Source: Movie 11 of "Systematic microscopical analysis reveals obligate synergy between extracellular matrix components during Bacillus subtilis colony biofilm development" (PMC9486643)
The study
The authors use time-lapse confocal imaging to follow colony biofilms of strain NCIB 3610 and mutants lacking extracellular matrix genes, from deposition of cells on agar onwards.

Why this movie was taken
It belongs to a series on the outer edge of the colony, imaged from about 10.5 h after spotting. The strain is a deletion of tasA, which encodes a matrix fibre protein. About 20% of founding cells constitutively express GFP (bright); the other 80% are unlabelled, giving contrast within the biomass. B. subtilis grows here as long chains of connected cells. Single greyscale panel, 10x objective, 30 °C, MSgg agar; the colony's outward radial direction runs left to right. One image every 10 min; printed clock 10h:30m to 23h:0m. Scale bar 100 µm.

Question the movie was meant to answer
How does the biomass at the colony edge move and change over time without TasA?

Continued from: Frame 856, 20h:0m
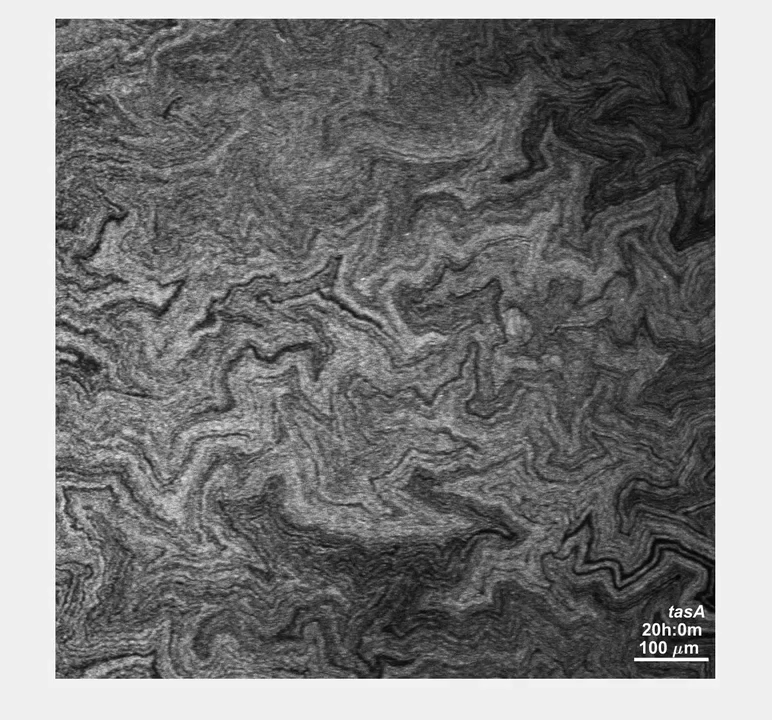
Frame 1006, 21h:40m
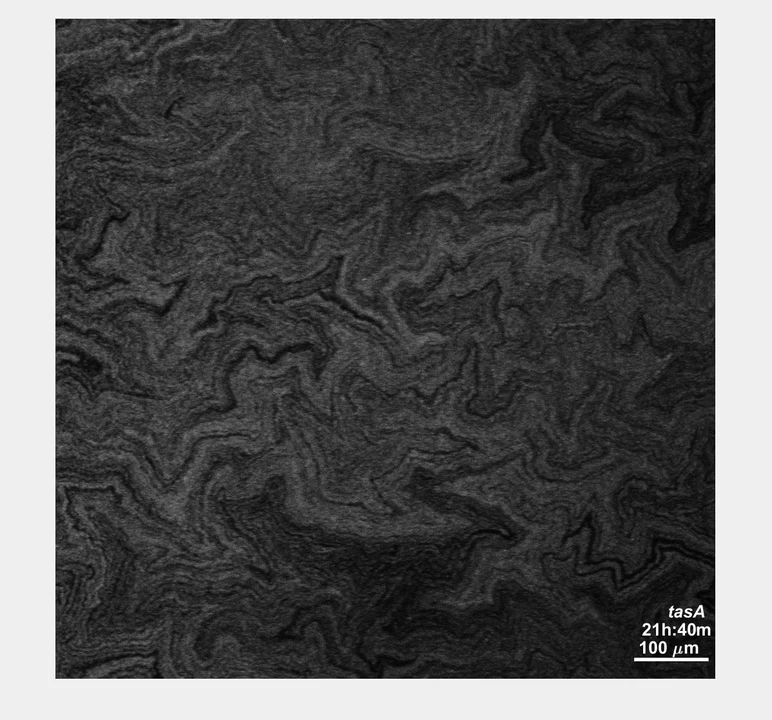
The *tasA* mutant's main folds stay locked in plane for another 100 min, but the chains within its outer biomass lose their fine order. The corners of the interior zigzags and the larger unlabelled seams all stay within a few µm of their places, whereas at the earlier 2 h doubling a 300 µm radial segment would have gained over 200 µm. Outward creep has ended, and the outer biomass even eases back by about 1–3 µm, perhaps as the agar dries or stress relaxes. Labelled and unlabelled lineages still haven't intermixed on a large scale without TasA.

Inside those fixed borders, strands that ran smooth and parallel nearest the front turn short, wavy and grainy, and narrow unlabelled seams there crumple or fade, while the interior pattern hardly changes. The cells probably still grow and buckle at fine scale, tipping out of plane or layering; in other work, buckled *B. subtilis* chains pile into multilayered structures [PMC6533293]. A drift in focus could contribute. The rounded GFP patch fades toward its surroundings though its outline can still be traced. GFP signal repeatedly falls and recovers, so the dim ending most likely reflects acquisition, not cell death.

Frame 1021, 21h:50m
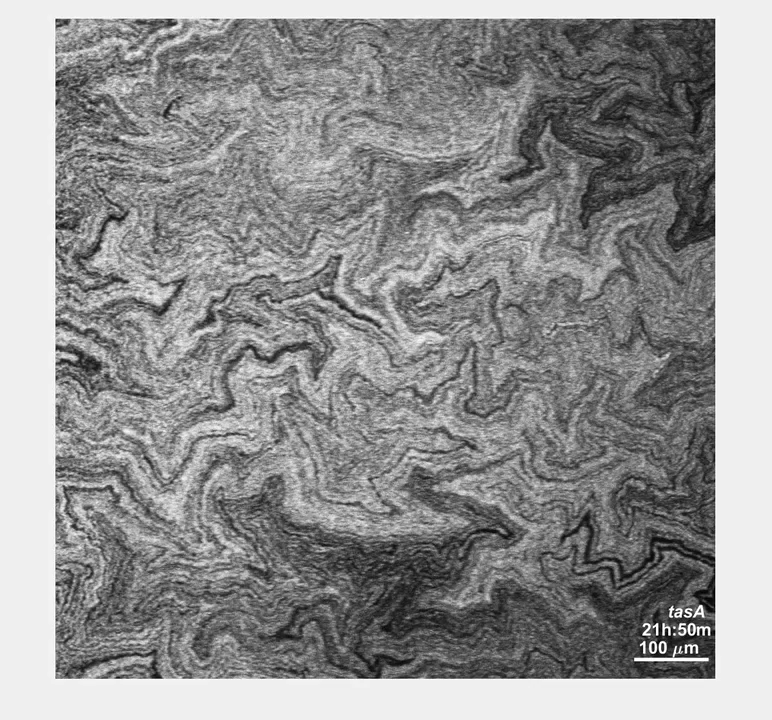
The *tasA* mutant's biomass in view remains locked in plane for another 10 min. The interior zigzags, the long unlabelled seams between folded bundles and the sharp kinks nearest the front all keep their corners to within about 1 µm, so cells here add no measurable in-plane length. Chains may still grow slowly into thickness or fine buckling.

GFP signal returns strongly in interior and outer bundles alike, and the same lineages reappear with the same borders. The cells therefore kept their GFP through the dim frame at 21h40m, which weighs against lysis there. New synthesis is an unlikely source, since folding and oxygen-dependent chromophore maturation would hardly raise every bundle in step within 10 min. Strands were already well resolved when dim, so a change in illumination or detection explains this jump better than focus, unlike the uneven rise at 20h. Because GFP is stable, its retention shows that cells are intact, not that they are still growing.

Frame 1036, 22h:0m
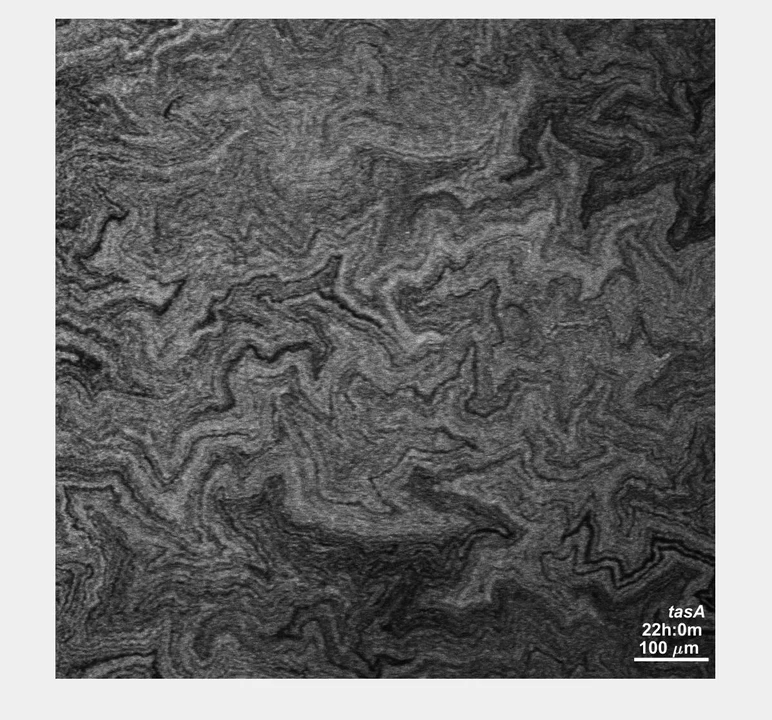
The *tasA* mutant's biomass in view stays locked in plane for another 10 min. The interior zigzags, the V-shaped GFP folds and the kinked unlabelled seams nearest the front keep their corners to within about 1 µm, so cells still add no measurable in-plane length, though slow thickening would be missed.

GFP signal falls by a similar degree in interior and outer bundles, while fine strands stay sharp. Mass lysis would release GFP that could diffuse across these narrow unlabelled seams within minutes and blur them, yet their borders hold. Lack of oxygen would block maturation of new GFP but wouldn't erase the mature protein. Cytoplasmic acidification can dim GFP reversibly, but such a synchronous swing, after similar repeated ones, is improbable in folded biomass that must vary locally in oxygen and nutrients. Illumination or detection remains the best explanation, so the dimming gives no evidence of cell death.

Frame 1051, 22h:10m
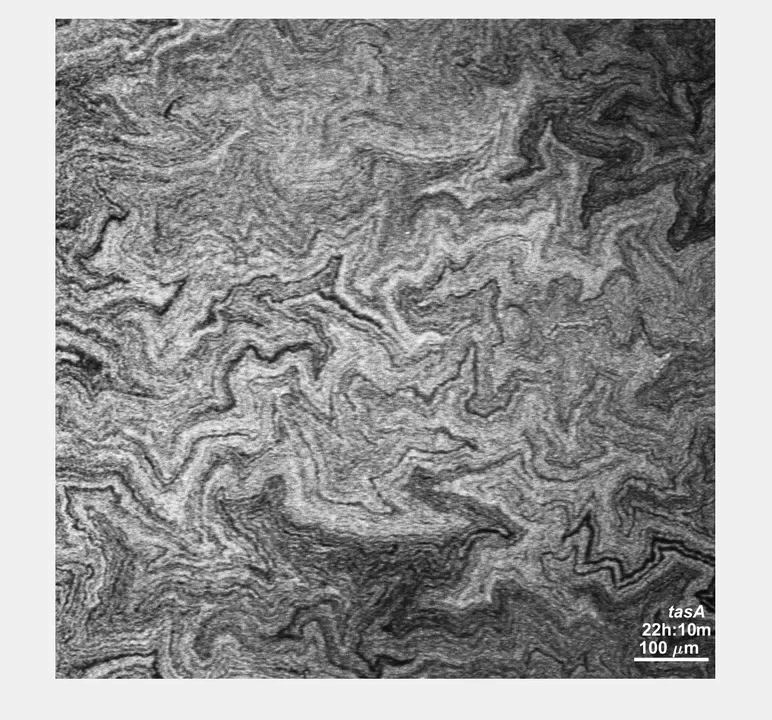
The *tasA* mutant's biomass in view stays locked in plane for another 10 min: the deep V-shaped GFP fold, the interior zigzags and the kinked unlabelled seams nearest the front keep their corners to within about 1 µm. Its cells also seem to remain chained. In other work, *B. subtilis* switches between chained cells and separate motile ones. Many free swimmers would soon carry GFP cells across these seams, some only a few µm wide, yet the seams stay continuous. So losing TasA has not led to large-scale dispersal here, although a motile minority, or cells released but jammed in place, would go unnoticed.

GFP signal recovers in the same lineages by nearly the same factor, about 1.5-fold, in interior and outer bundles. That again argues against lysis during the dim frame and points to illumination or detection more than to a focal plane crossing biomass of uneven height.

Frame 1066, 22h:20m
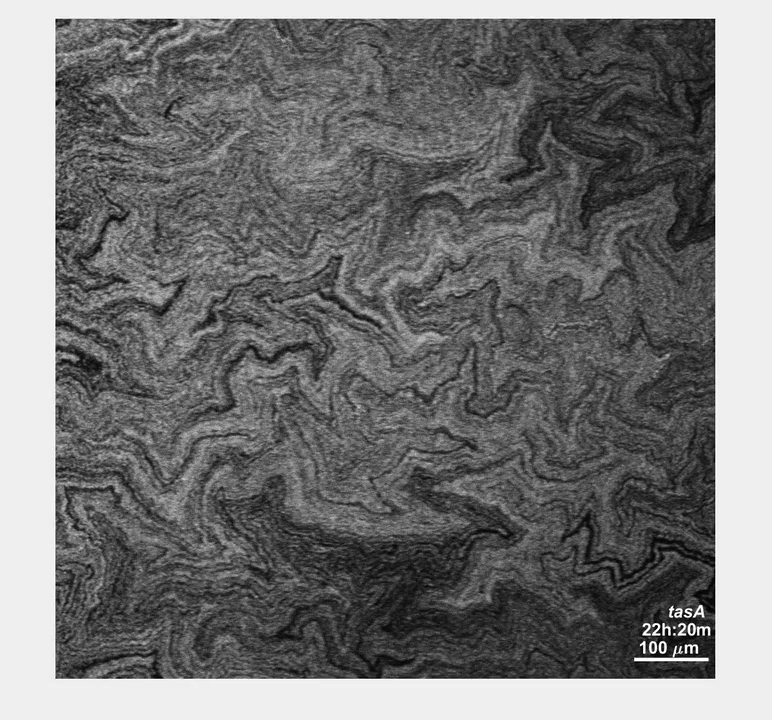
The *tasA* mutant's biomass in view stays locked in plane for another 10 min. The V-shaped GFP folds, the stepped unlabelled seam beside them and the kinked seams nearest the front keep their corners to within about 1 µm. Its cells therefore still add no measurable length, although slow thickening would be missed. In other work, *B. subtilis* cells that run short of nutrients in biofilms often enter sporulation, and a wave of it can follow the expanding edge while a narrow front of growing cells carries on [PMC12919038]. Some cells here may be on that path, but individual cells and spores can't be resolved at this scale, so the arrest of movement doesn't reveal their fate.

GFP signal falls by about 30% nearly evenly in interior and outer bundles. The lineage borders persist, so this dimming gives no evidence of lysis or of chains coming apart; illumination or detection remains the likeliest cause.

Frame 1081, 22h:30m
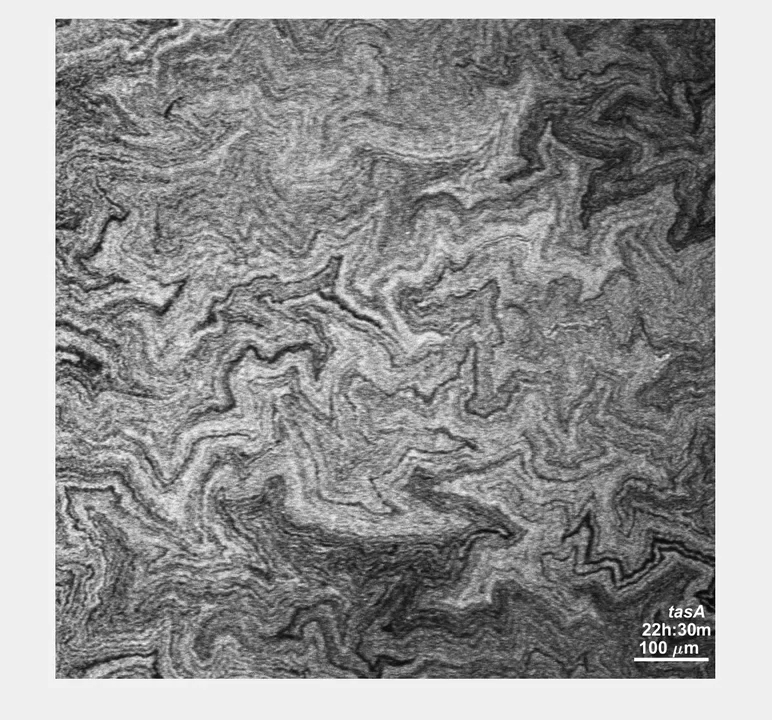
The *tasA* mutant's biomass in view stays locked in plane for another 10 min. The broad V-shaped GFP fold in the interior, the stepped unlabelled seam above it and the kinked seams nearest the front keep their corners to within about 1 µm, so cells still add no measurable in-plane length, though slow thickening would be missed.

GFP signal rebounds about 1.4-fold in the same lineages, evenly from the interior to the biomass nearest the front. This second reversal within 20 min rules out lysis as the cause of the dim frame and again points to acquisition.

In this frame GFP-bright biomass covers much more than the 20% of founders that carried the label. Few founder lineages usually supply an expanding edge, so labelled ones may have been overrepresented here by chance. Signal from chains above and below the focal plane could also fill in unlabelled strands, so bright area doesn't measure GFP cell number.

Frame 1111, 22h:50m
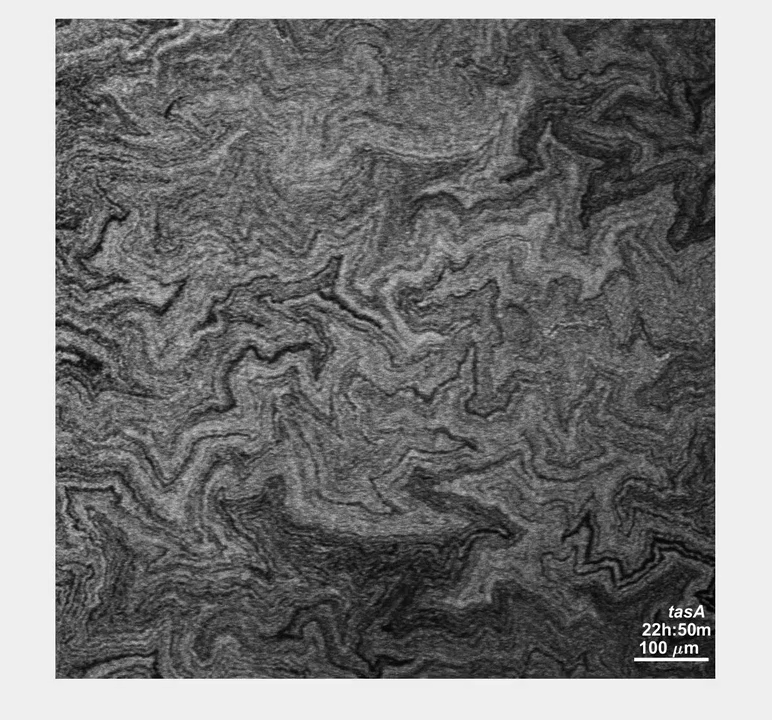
The *tasA* mutant's biomass in view stays locked in plane for another 20 min. The V-shaped GFP fold in the interior, the stepped unlabelled seams beside it and the zigzag seam nearest the front keep their corners to within about 1 µm, so cells still add no measurable in-plane length.

Large-scale uplift also seems absent. In other work, *B. subtilis* biofilms relieve growth stress by wrinkling out of plane, helped by matrix and local cell death. A wrinkle rising by tens of µm would throw some bundles out of focus and shift their neighbours, yet the main seams stay in focus and in place throughout this field. Nearest the front, chains within bundles remain grainy rather than neatly parallel, so fine-scale tilting or layering of a few µm may still be present. In other work TasA, like EPS, is needed for colony wrinkling [PMC4403855], but without wild type the lack of wrinkles here can't be credited to its loss.

GFP signal holds until 22h40m, then falls across the field within 10 min while lineage borders persist, so it again most likely reflects acquisition, not lysis.

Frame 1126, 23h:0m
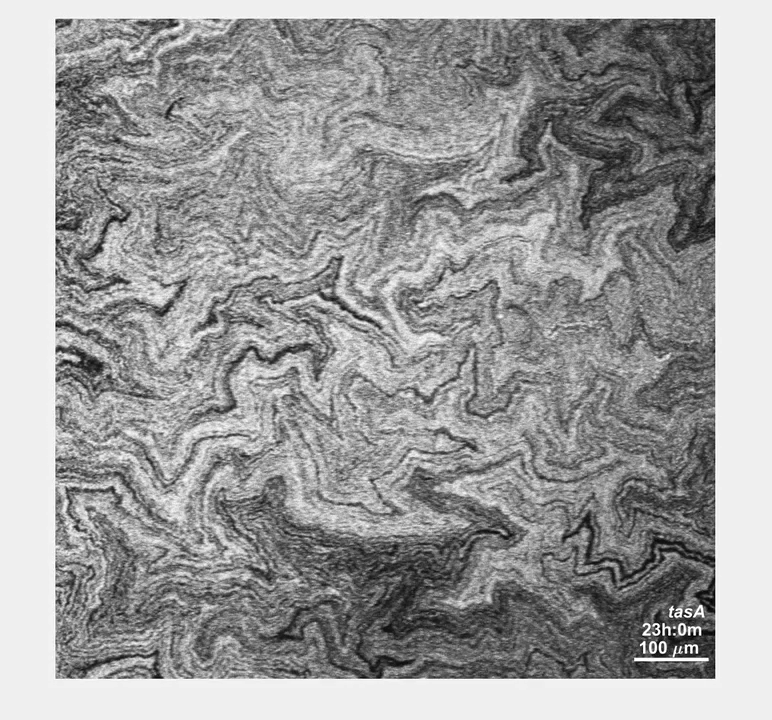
The *tasA* mutant's biomass in view ends the movie still locked in plane. The V-shaped GFP fold in the interior, the stepped unlabelled seams near it and the zigzag seam nearest the front keep their corners to within about 1 µm, so cells add no measurable in-plane length. GFP signal recovers across the field in the same lineages, which again argues against lysis during the dim frame. Beneath these swings it has climbed: the brightest frames are about 40% brighter now than at 19h20m, although the folds hardly moved. Labelled cells may still be making GFP or the biomass thickening, but a slow change in acquisition could do the same.

Across the movie, chain growth without TasA carried the edge outward at about 2.3–2.8 µm/min until the rim left view at 15h50m. The biomass left behind then slowed, buckled and froze, the interior by about 19h and the outermost part by about 20h, into folds that still separate labelled from unlabelled lineages even as fine chain alignment was lost. EPS, BslA and chaining itself probably suffice for that cohesion. Whether wild type spreads faster or folds differently needs its own movie, and the rim's later speed is unknown.

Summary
*B. subtilis* daughter cells stay joined, so elongation lengthens chains that neighbours and agar confine. Chains buckle into loops, and growth summed across an outer band pushes the front outward. At 10h30m the *tasA* mutant already has a lobed front of nested loops. Its leading lobe advances at about 2.3–2.8 µm/min until it leaves view at 15h50m. Speed falls steeply behind the rim: from 12h10m to 13h50m the rim gains about 280 µm, while a bundle some 260 µm back moves about 90 µm. This gradient draws folds out along the radius. As the front moves on, each region slows and crumples into zigzags, interior biomass first and outer biomass mainly from 16h50m to 19h10m. Interior folds are fixed by about 19h; the biomass nearest the front creeps on by up to about 8 µm until 20h, then eases back inward by 3–5 µm by 23h. Bundles therefore keep a record of past flow, although outer chains lose their fine parallel alignment. Repeated field-wide swings in GFP signal most likely come from acquisition; beneath them the signal slowly climbs.

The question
The movie answers this partly. It shows clearly how the edge moves without TasA: steady advance with a radial velocity gradient (10h30m–15h50m), slowing and buckling (to 19h10m), then in-plane arrest of the biomass left behind, complete by about 20h. The 17h40m and 19h40m frames show outer arcs becoming angular folds; 19h40m, 22h and 23h show the main folds held in place. Labelled and unlabelled bundles stay separate throughout, so TasA isn't required for spreading, chaining or large-scale cohesion. This fits earlier work in which EPS was essential for looped chain bundles, whereas *tasA* loops were only smaller and more folded than wild type [PMC4403855]. A companion *tapA* colony advances at about 3.3 µm/min and then settles into folds too, but single colonies can't establish a difference. Whether TasA loss alters speed, folding or thickness can't be judged without wild type. The rim's behaviour after 15h50m and growth out of plane also remain unknown.

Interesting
1. Biomass stops deforming hours after the front passes, yet its GFP signal rises about 40% from 19h20m to 23h. Nutrient depletion, friction or crowding could limit movement while cells still make GFP or thicken the layer; a slow drift in acquisition is also possible, since the *tapA* movie brightens similarly. I'm confident of the in-plane arrest but not the cause. Testing would combine a growth-rate reporter with bead tracking and a fluorescence standard, while varying nutrients and agar stiffness.

2. GFP-bright biomass covers far more than the founders' 20%, already nearly half of the interior at 13h50m, while the *tapA* edge has only about a fifth by the same measure. A few labelled lineages may have supplied this edge by chance, but out-of-plane light and display contrast could inflate the area, so confidence is low. Two-colour founders with swapped labels, several edge sectors and cell counts from excised biomass would test this.

3. Between about 18h and 21h40m, outer chains go from smooth parallel strands to a grainy texture, and the rounded GFP patch and narrow unlabelled seams fade, while larger seams stay sharp. Chains may be buckling finely, tipping upright or layering where biomass is youngest. The *tapA* colony loses alignment too, but less. I'm confident of the change and unsure of its cause, since focal drift could contribute. Timed z-stacks with a second label in the unlabelled cells would distinguish these.

